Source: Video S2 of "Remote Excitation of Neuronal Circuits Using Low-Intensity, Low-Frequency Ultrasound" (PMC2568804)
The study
The authors transmit low-intensity, low-frequency ultrasound through mouse hippocampal slice cultures and whole ex vivo brains, and use fluorescent indicators to test whether it affects neurons and synapses.

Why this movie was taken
It is part of the tests on synaptic vesicle release. It is a single-panel confocal time series of an organotypic hippocampal slice culture from a thy-1-synaptopHluorin (spH) mouse, made at postnatal day 7-8 and kept 7-12 days in vitro. spH (green) is a pH-sensitive probe of synaptic vesicles; it brightens when vesicles fuse with the membrane and lose protons. CA1 stratum pyramidale (cell body layer) is at upper left, with proximal stratum radiatum towards lower right. A red "stim" label marks delivery of the ultrasound stimulus LILFU-1 (0.44 MHz, 10-cycle tone bursts, repetition rate swept 0-100 Hz over 5 s) from a transducer below the slice. No drug treatment is mentioned. The frame interval and scale are not given.

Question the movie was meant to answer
Does spH fluorescence differ before, during and after the ultrasound stimulus, and if so, where and with what time course?

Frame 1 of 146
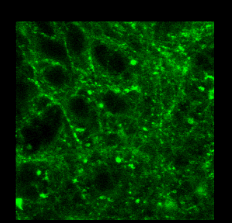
The tissue is area CA1 of a cultured hippocampal slice, where pyramidal cell bodies pack beside the stratum radiatum, the neuropil in which their dendrites receive axonal input. spH sits inside synaptic vesicles, where proton pumps keep the lumen acidic and the probe is largely quenched. When an action potential opens presynaptic calcium channels, vesicles fuse and the probe meets neutral extracellular fluid and brightens; in other preparations, retrieval and reacidification dim it again over seconds to tens of seconds. The signal therefore reports the balance of exocytosis against retrieval, and the experiment asks whether ultrasound tips it.

No stimulus is marked yet, so this is the starting state. The somata exclude the probe and stand out as dark ovals, while spH outlines the spaces between them and fills the radiatum neuropil with fine puncta, many probably boutons. A beaded process running between the cell bodies is probably an axon with varicosities. This resting glow need not mean ongoing release: it probably includes spH stranded on the plasma membrane and incompletely quenched vesicles. The few largest, brightest bodies may be clustered terminals, swollen axons or autofluorescent debris. One frame cannot show spontaneous release, so only a change from this pattern will be informative.

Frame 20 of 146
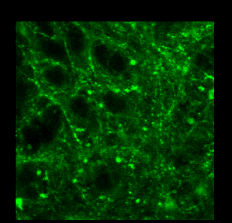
The terminals show no burst of release before any ultrasound. The same spH puncta persist in the radiatum and around the somata, and the whole field dims smoothly by about 4% over the 20 frames, fastest at the start. A loss this even, shared by bright boutons and neuropil alike, is probably bleaching of the exposed, unquenched spH, with exocytosis and retrieval near balance underneath it. Sparse spontaneous fusion of one or a few vesicles per bouton could easily be lost in this resting glow.

This slope is the true baseline: without a response, spH should keep falling gently, so a flat signal would already mean added fluorescence, and any later return should be judged against a falling line. At a large dark soma profile in the pyramidal layer, a faint spH-lined partition between two dark lobes becomes easier to see as the image noise settles, although its contrast barely changes. These are probably two adjacent cell bodies, or a cell body beside a thick dendrite, with spH-bearing membrane or axon between them, and not a site of new release.

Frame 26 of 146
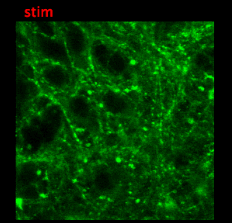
The terminals have begun to respond to ultrasound, with release now outpacing retrieval across the whole field. The stim mark appears just after the last baseline frame; for three frames spH only continues its slow decline, then at the fourth marked frame it turns upward, and it is already about 11% above baseline here. Roughly 95% of the puncta brighten, along with beaded processes and the neuropil between somata, and every region turns within a frame or so of the others, so no wave crosses the tissue. The cell bodies stay dark, as expected if the added signal comes from vesicle membrane in axons.

If the mark spans the 5 s sweep, the delay is just under a second. Because the repetition rate starts near zero, terminals may need several tone bursts before fusion becomes visible. Ultrasound probably depolarizes axons or terminals and admits calcium; in cultured cortical neurons it opens mechanosensitive calcium-selective channels (PMC8789820). spH cannot show which step comes first.

Sideways movement is negligible and the image softens only slightly, so a focal shift alone would not lift every region together. A shift in extracellular pH could also brighten surface spH.

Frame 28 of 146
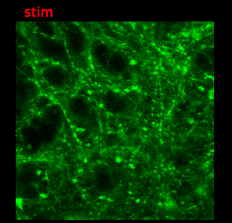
The terminals are in their fastest phase of brightening so far, so under continuing ultrasound fusion is well ahead of retrieval. spH climbs in both frames, by nearly 4% of baseline per frame, and reaches about 18% above baseline; it does not pause or dip. The gain is shared by puncta, beaded processes and the faint glow between them in the proximal radiatum and around the somata, and no single group of terminals flares ahead of the rest.

A rise this steep and this synchronous suggests that many small terminals are recruited together, as a stimulus reaching the whole slice would do, although rapid firing through connected axons would look the same at this frame rate. The increase in the haze could come from boutons below the resolution of the image, from fused spH spreading along axonal membrane, or from out-of-focus terminals above and below. The somata and bright bodies stay in place and the puncta pattern is nearly the same as before, so this is mainly a brightening of existing structures and not new ones moving into view.

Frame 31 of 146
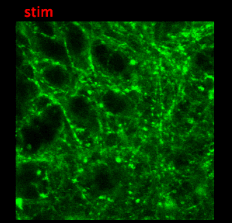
The terminals keep gaining spH under continuing ultrasound, now about 25% above baseline, so exocytosis still exceeds retrieval. The climb is unbroken but slowing: each frame adds a little over 2% of baseline here, compared with nearly 4% just before. Almost all puncta share it, as do the beaded axon-like processes and the neuropil bordering the pyramidal somata, while the soma interiors remain dark.

The slowing is informative because the repetition rate should be sweeping upward. If each tone burst released a fixed amount, the rise would steepen; instead the added signal per frame falls. Ready vesicles may be running down, calcium channels may be inactivating, or retrieval and reacidification may be starting to remove spH nearly as fast as it arrives.

The boutons keep their places, which excludes sideways movement as the cause, though a small axial change may contribute. The brightest clustered terminals gain proportionally less than the neuropil, either because a large resting surface pool hides their release or because they lie near the top of the display range.

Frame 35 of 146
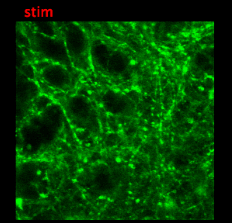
The terminals go on accumulating fused spH during the ultrasound, reaching about 31% above baseline, and the gain per frame keeps shrinking. The radiatum puncta, the beaded axon-like processes and the rims of the somata all brighten further. The varicose process beside the large dark soma keeps its beads while its upper part fills in, so no bouton there visibly empties.

The decelerating climb is what a terminal would give if fusion continued while retrieval and reacidification caught up with it. In other preparations, blocking the vesicle proton pump separates these two, because fused spH then cannot dim again. The curve also fails to steepen as the repetition rate sweeps upward, so release per burst probably falls, as ready vesicles are used or calcium channels inactivate. It is not that the response is too small to resolve: the rise is far larger than the variation between neighbouring frames.

The increase is strongest around the pyramidal layer and the adjoining radiatum and weaker farther into the radiatum. That could reflect where spH-bearing boutons are densest, or where the sound or the excited circuit acts most strongly.

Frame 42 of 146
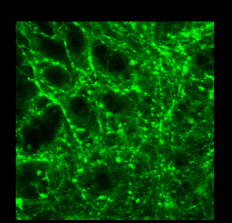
The ultrasound has just ended, yet the terminals keep gaining spH, now about 38% above baseline. The stim mark is gone for only the last three frames, and the radiatum puncta, beaded processes and soma rims are still brightening in those frames, although each adds less than the one before.

Continued gain after the stimulus means that fusion still slightly exceeds retrieval. Residual calcium in the terminals, or local firing that outlasts the sound, could drive such late release. If the mark spans the whole 5 s sweep, these three frames cover less than a second, too short for much recovery: measured in cultured hippocampal neurons, retrieval takes about 5-12 s for one class of events and more than 20 s for another (PMC5959719). The persistence argues against a direct optical or mechanical effect of the sound field, which should vanish when the sound stops; slow warming or a pH change would not.

A slow focal drift adds to the picture: a few thin processes among the somata become clearer while some beads hardly change. It is too small to explain a field-wide rise.

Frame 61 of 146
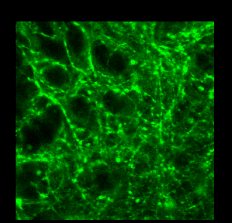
The terminals pass their peak in this interval and begin to recover. spH goes on rising for about 12 frames after the ultrasound ends, to roughly 41% above baseline, holds briefly, and then turns over; by this frame it is down to about 37%. If the stimulus mark spanned 5 s, the turning point lies about 3 s after its end. At that moment fusion and reacidification balance; afterwards removal of exposed spH wins.

Release therefore probably outlasted the sound by a few seconds, or retrieval needed that long to catch up. The turn is seen across the field at nearly the same time, in boutons, beaded axons and neuropil alike, which fits a shared response of many terminals and not a few active synapses. A slow reversal of extracellular pH would also act on the whole field.

Focus is not perfectly steady: thin axon-like fibres become clearer, including one over the mid-field soma and a nearly parallel pair running through the proximal radiatum. Some of these may be axons filling with fused spH; others are probably drifting into the plane. Gross tissue movement or damage is not visible.

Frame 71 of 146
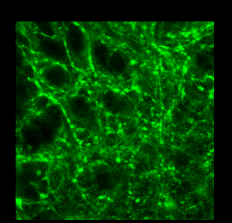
The terminals are now clearly recovering, with retrieval and reacidification ahead of fusion. spH falls in every frame of this interval, from about 37% to about 31% above baseline, and the fall is gathering pace. It is shared by the radiatum puncta and the haze between them, and no bouton switches off abruptly. If the stimulus mark spanned 5 s, about 8 s have now passed since it ended, yet most of the response remains. That slow start fits vesicles waiting on the surface or not yet reacidified; in cultured hippocampal neurons, reacidification alone had time constants of about 9-23 s (PMC4117485).

Bleaching at the pre-stimulus pace, about 0.2% per frame, would account for only part of the loss, which now runs at about 0.7% per frame.

The thin axon curving past the mid-field soma now looks more beaded, and a straight fibre just below that soma has become easier to follow. Vesicle cycling would not readily bring one fibre into view while the field dims, so some focal drift continues. One soma beside the beaded process has lost part of its dark outline, probably for the same reason; the other large somata stay dark and in place.

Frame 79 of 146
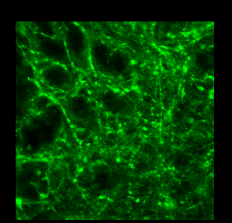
The terminals continue their return toward rest, and the decline has become steady and clear: spH drops from about 31% to about 24% above the pre-stimulus level over these eight frames. Retrieval and reacidification therefore run well ahead of fusion. Puncta, beaded processes and the diffuse glow of the radiatum dim together, without an abrupt step. If the stimulus mark spanned 5 s, about 10 s have passed since it ended, within the range of vesicle retrieval measured in other preparations.

The loss is roughly four times faster than the bleaching seen before the stimulus, so bleaching alone does not explain it unless the newly exposed spH bleaches unusually fast.

Focus drift still affects single structures. The thin axon curving past the mid-field soma, which had been gaining visible beads, now fades more than its neighbours. Such local differences concern which fibres lie in the plane; the shared decline is more simply read as a change in exposed spH. The main boutons and parallel axon-like fibres persist, and the somata show no swelling.

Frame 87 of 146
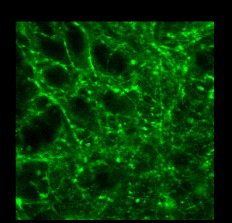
The terminals are in the fastest part of their recovery, not yet at a steady state. spH falls by nearly 1% of baseline per frame, from about 24% to about 17% above the pre-stimulus level, and passes half of its peak gain within this interval. If the stimulus mark spanned 5 s, that half-way point comes about 11 s after the end, and this frame about 13 s. Such timing is in keeping with vesicle retrieval and reacidification over several to tens of seconds, as in other preparations, with bleaching taking a minor share.

The main boutons, the clustered terminals along the mid-field soma and the parallel axon-like fibres keep their pattern as they dim, so the response reverses in the same structures that brightened.

Focus drift still contributes: small dark gaps beside the mid-field soma and at the end of the long process running from the pyramidal layer become better outlined, probably small spH-free profiles coming into the plane. No bouton flares, so there is no sign of delayed, self-sustaining release after the ultrasound.

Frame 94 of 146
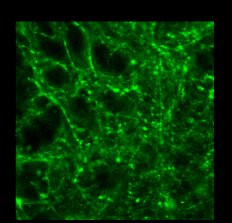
The terminals are still recovering at close to the fastest rate, with retrieval and reacidification well ahead of fusion. spH falls from about 17% to about 10% above the pre-stimulus level, and some of the brightest boutons have already returned to or below their starting brightness while much of the neuropil and the beaded processes remain raised. If the stimulus mark spanned 5 s, about 14 s have passed since it ended. Against the bleaching slope seen before the ultrasound, roughly half of the peak gain is still present, so recovery is only about half done.

The unevenness may mean that large boutons recapture spH faster, or that spH left along axons and in fine terminals clears more slowly. It could also come from bleaching and a shifted focal plane, which would dim the selected bright spots most.

The varicose process leaving the pyramidal layer keeps its beads, and the clustered terminals by the mid-field soma stay bright. The parallel radiatum fibres fade. The large somata stay dark and in place, without visible delayed swelling.

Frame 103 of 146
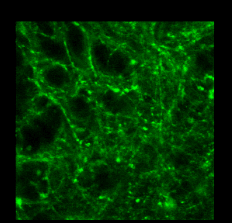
The terminals have brought spH almost back to the pre-stimulus level, with retrieval and reacidification still ahead of fusion. The signal falls smoothly from about 10% to about 3% above that level, without any rebound on the way. The clustered terminals along the mid-field soma, the beads of the process leaving the pyramidal layer and the parallel radiatum fibres keep their positions while dimming with the rest.

If the stimulus mark spanned 5 s, about 17 s have passed since it ended. The match with the starting brightness does not yet mean full recovery: bleaching should by now have pulled a resting slice well below its starting level, so some exposed spH from the stimulus probably remains. Slow retrieval of more than 20 s, described for about 40% of fusion events in cultured hippocampal neurons (PMC5959719), would leave such a tail.

Further loss is therefore expected from both processes, and the two cannot be separated without an unstimulated slice or a pH-insensitive marker. No new phase of release appears, and the large somata stay dark and unswollen.

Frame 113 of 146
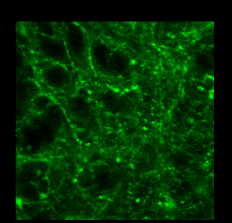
The terminals cross back through their pre-stimulus spH level in this interval, and no new burst of release follows the ultrasound. spH falls from about 3% above to about 4% below that level, passing it near the middle of the interval; if the stimulus mark spanned 5 s, the crossing comes about 18 s after its end and this frame about 19-20 s. The fall is still steady but a little slower than before, as expected when less fused spH is left to retrieve.

Going below the start is not a sign that vesicles become more acidic than at rest. Bleaching at the pre-stimulus pace would by itself have lowered a resting slice further than this, so the terminals probably still carry a small excess of exposed spH.

Most bright boutons are now dimmer than at the outset, while the clustered terminals along the mid-field soma have only just fallen to about their original brightness. Those clusters may hold a large standing pool or recover slowly, although their near-maximal display brightness compresses their changes. The large somata remain dark and unswollen.

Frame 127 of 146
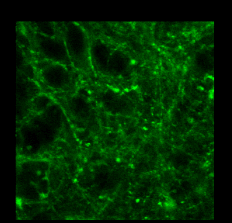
The terminals approach rest, with no sign that fusion again outpaces retrieval. spH keeps falling, more slowly than before, from about 4% to about 11% below the pre-stimulus level. The loss is field-wide: the proximal radiatum haze, most boutons and the upper part of the long varicose process all fade, while the beads at that process's far end and the clustered terminals by the mid-field soma stay the most conspicuous.

If the stimulus mark spanned 5 s, about 23 s have now passed since it ended. Dimming at about 0.5% per frame is still more than twice the loss seen before the ultrasound, so part of it is probably late retrieval and reacidification, and the rest bleaching. Bleaching alone, continued from the baseline, would have taken the signal at least this low, which is why a level below the start does not show damage or loss of vesicles.

One soma beside the beaded process has lost much of its dark outline and a small spH-free profile has appeared above it, probably through a slow shift of the tissue or focal plane. The other large somata stay dark and unswollen, so no delayed injury is visible.

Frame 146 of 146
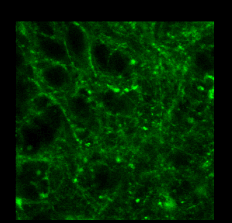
The terminals end the recording close to rest, with no late wave of release. spH slides from about 11% to about 17% below the pre-stimulus level, at about 0.3% per frame, approaching the slope seen before the ultrasound. About 94% of the puncta now lie below their starting brightness. Continued bleaching at the baseline pace predicts a loss of this order, so the terminals have probably retrieved and reacidified nearly all the spH exposed by the stimulus. If the stimulus mark spanned 5 s, about 28 s have passed since it ended.

Over the whole movie, spH began to rise within about a second of ultrasound onset, climbed throughout the stimulus, peaked about 41% above baseline some 3 s after it, fell to half by about 11 s and recrossed the starting level by about 18 s. That order fits substantial, reversible exocytosis shared by many boutons. Focus drift changed which thin fibres were visible but cannot easily produce so smooth and general a rise and fall. A change in extracellular pH acting on surface spH remains possible. Blocking sodium channels or vesicle fusion, and a sham run, would test the cause. The large somata stay dark and unswollen.

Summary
Presynaptic terminals in CA1 hold spH quenched in acidic vesicles. Fusion brightens it; retrieval and reacidification dim it, so brightness reports the balance between them. Over frames 1-20 the field dims smoothly by about 4%, probably bleaching. Ultrasound is marked from frame 21 to frame 39. spH turns upward at frame 24 almost everywhere at once, climbs fastest near frames 25-27, and is about 25% above baseline at frame 31 and 36% when the mark ends.

The rise outlasts the stimulus. spH peaks near frame 51, about 41% above baseline, then falls without a break: about 31% at frame 71, 10% at frame 94, back to the starting level near frame 107, and 17% below it at frame 146. Bleaching at the pre-stimulus pace predicts an end level of that order, so recovery is probably nearly complete. Most large somata stay dark and keep their size.

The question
Yes: spH differs before, during and after ultrasound. If the mark spans 5 s, the rise starts about 0.8 s after onset, peaks about 3 s after the end, is halved by about 11 s and gone by about 18 s. It is spread over boutons, axon-like processes and perisomatic neuropil; about 97% of puncta rise. It is strongest around the pyramidal layer and adjoining radiatum and weaker farther into the radiatum. The slow fall fits retrieval and reacidification, which take several to tens of seconds in cultured hippocampal neurons (PMC5959719, PMC4117485). Movement is below half a pixel, and slow focal drift is too small and patchy to explain the field-wide transient. One slice without a sham run or blocker cannot prove that fusion is the cause: a change in extracellular pH acting on surface spH could contribute. Nor does the movie show whether calcium entry or firing came first.

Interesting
1. The rise slows while the repetition rate should be sweeping upward, yet continues for about 3 s after the sound. Ready vesicles may run down or retrieval catch up early, with residual calcium or local firing sustaining release later. In the study's calcium movie, from another slice, the dye signal jumps one frame after the mark appears and is already falling as it ends, so release here may outlast the main calcium rise. Confidence is low to moderate. Imaging calcium and spH together, and blocking the proton pump, would separate these.

2. Clustered terminals beside the mid-field soma gain less than the neuropil and remain conspicuous at frame 146, about 10% below their start. They may hold a large surface pool, but they lie near the top of the display range, which compresses their changes. Confidence is low. Acid quenching and ammonium would measure the two pools.

3. Some bright boutons are at or below their starting level by frame 94 while neuropil and beaded axons are still raised. Fused spH may spread along axons and clear slowly from there, but bleaching and drift could also produce this; one soma beside the beaded process gradually loses its outline. Confidence is low. Z-stacks with a pH-insensitive membrane marker would test it.

